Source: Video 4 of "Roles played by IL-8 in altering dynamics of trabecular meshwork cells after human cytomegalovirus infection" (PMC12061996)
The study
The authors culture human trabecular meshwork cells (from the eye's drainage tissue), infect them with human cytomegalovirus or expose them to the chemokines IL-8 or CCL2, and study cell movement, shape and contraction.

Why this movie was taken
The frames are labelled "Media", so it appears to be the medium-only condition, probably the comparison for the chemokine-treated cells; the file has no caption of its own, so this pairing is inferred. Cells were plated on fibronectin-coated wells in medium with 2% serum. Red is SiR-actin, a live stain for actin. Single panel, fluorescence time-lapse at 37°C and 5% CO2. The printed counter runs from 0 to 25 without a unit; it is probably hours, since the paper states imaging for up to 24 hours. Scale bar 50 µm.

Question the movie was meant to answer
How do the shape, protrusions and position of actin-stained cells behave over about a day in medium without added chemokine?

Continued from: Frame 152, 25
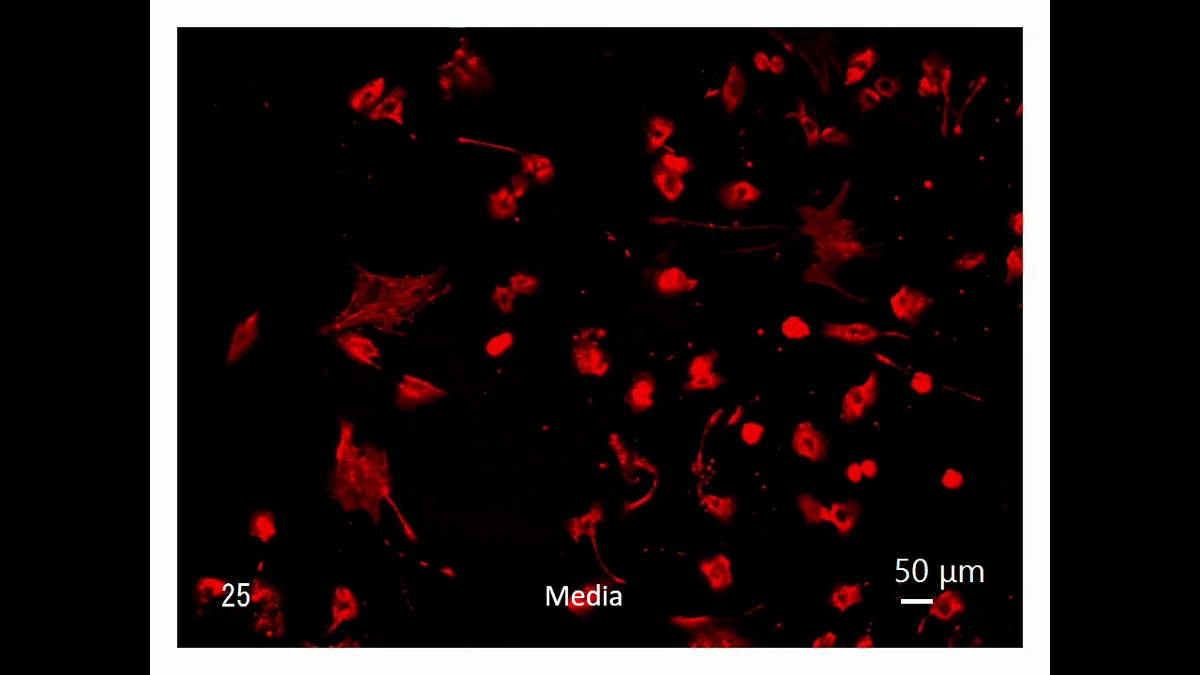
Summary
Trabecular meshwork cells on fibronectin move by pushing out actin-rich protrusions, anchoring them, and pulling the body and rear along, probably by myosin II contraction. At clock 0 they were mostly separate spindles or polygons. By clock 4 they were crawling individually and groups were breaking up. Rear release recurred throughout: some tails were drawn in, while others snapped and left actin-rich strands (clocks 7, 9, 16, 20 and 25). The long cell lost one arm by clock 9 and the other by clock 16, then drew out a new thin arm and broadened into a star. The beaded cell respread by clock 17 after apparent collapse. Probable divisions clustered around clocks 9–14 and 21–25, with few between: rounding, two lobes, then two respreading cells that often separated. Separate actin-bright bodies roughly doubled, from about 26 to 57; this includes some fragments. Cells became on average shorter and rounder, with little change in typical spread area. Division probably explains most of the increase, although some cells also entered from outside the field.

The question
The movie answers the question clearly in kind, but only partly in amount. Without added chemokine, cells cycled between spindle, branched and compact shapes, extended and withdrew protrusions, and shifted position individually (compare clocks 0, 13, 17 and 22). Steps between clock units were typically about 13 µm and their directions averaged out to almost nothing over the whole movie, so there was no lasting shared heading. Displacement varied: one cell moved about 140 µm by clock 4, while the large fibrous cell stayed near its starting place to clock 25. Probable division also changed shape and position, most clearly at clocks 11–14 and 22–25. Coarse sampling, one field, changing cell identities and an unconfirmed time unit prevent reliable speeds or persistence. SiR-actin signal in the typical cell rose by about half over the first ten units and then changed little; similar overall rises in the paper's HCMV and IL-8 movies suggest probe loading more than a response to medium. Nothing here shows what IL-8 or CCL2 does.

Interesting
First, a few large, fibrous cells shifted little and were not seen dividing, while smaller neighbours crawled and multiplied. Two of them, the large fibrous cell and the long cell, also gained less SiR-actin signal than the typical cell. They may be senescent or more contractile, strongly adherent cells; the contrast is clear, but the explanation is a guess. EdU, senescence-associated β-galactosidase, α-smooth muscle actin and traction force measurements would test it.

Second, probable divisions came in two waves, and the second was partly a second generation. Both daughters of the star-shaped cell that divided between clocks 10 and 11 most likely divided again by clock 24, and a daughter from clocks 12–13 divided by clock 25; other late dividers, such as the spindle below the large fibrous cell, had not divided earlier in view. Plating or feeding may have partly synchronised the cells, but chance or probe and light stress affecting rounding could contribute. I am fairly confident of many divisions, less so of synchrony, and the last rounded cells remain unresolved. A DNA marker, FUCCI, a death dye and low-light controls without SiR-actin would help.

Third, detached tails left actin-rich strands, some of which stayed in place for more than fifteen clock units. At clock 20 a cell met the long cell's old arm, and no comparable strand remained after it moved on. The strands could be retraction fibres, perhaps bearing migrasomes, which in other cells can be taken up by neighbours (PMC9023195), or remnants stabilised by the probe. Their release is well supported; their identity, and any uptake, is not. TSPAN4 and integrin imaging, plus a different actin reporter, would distinguish these.

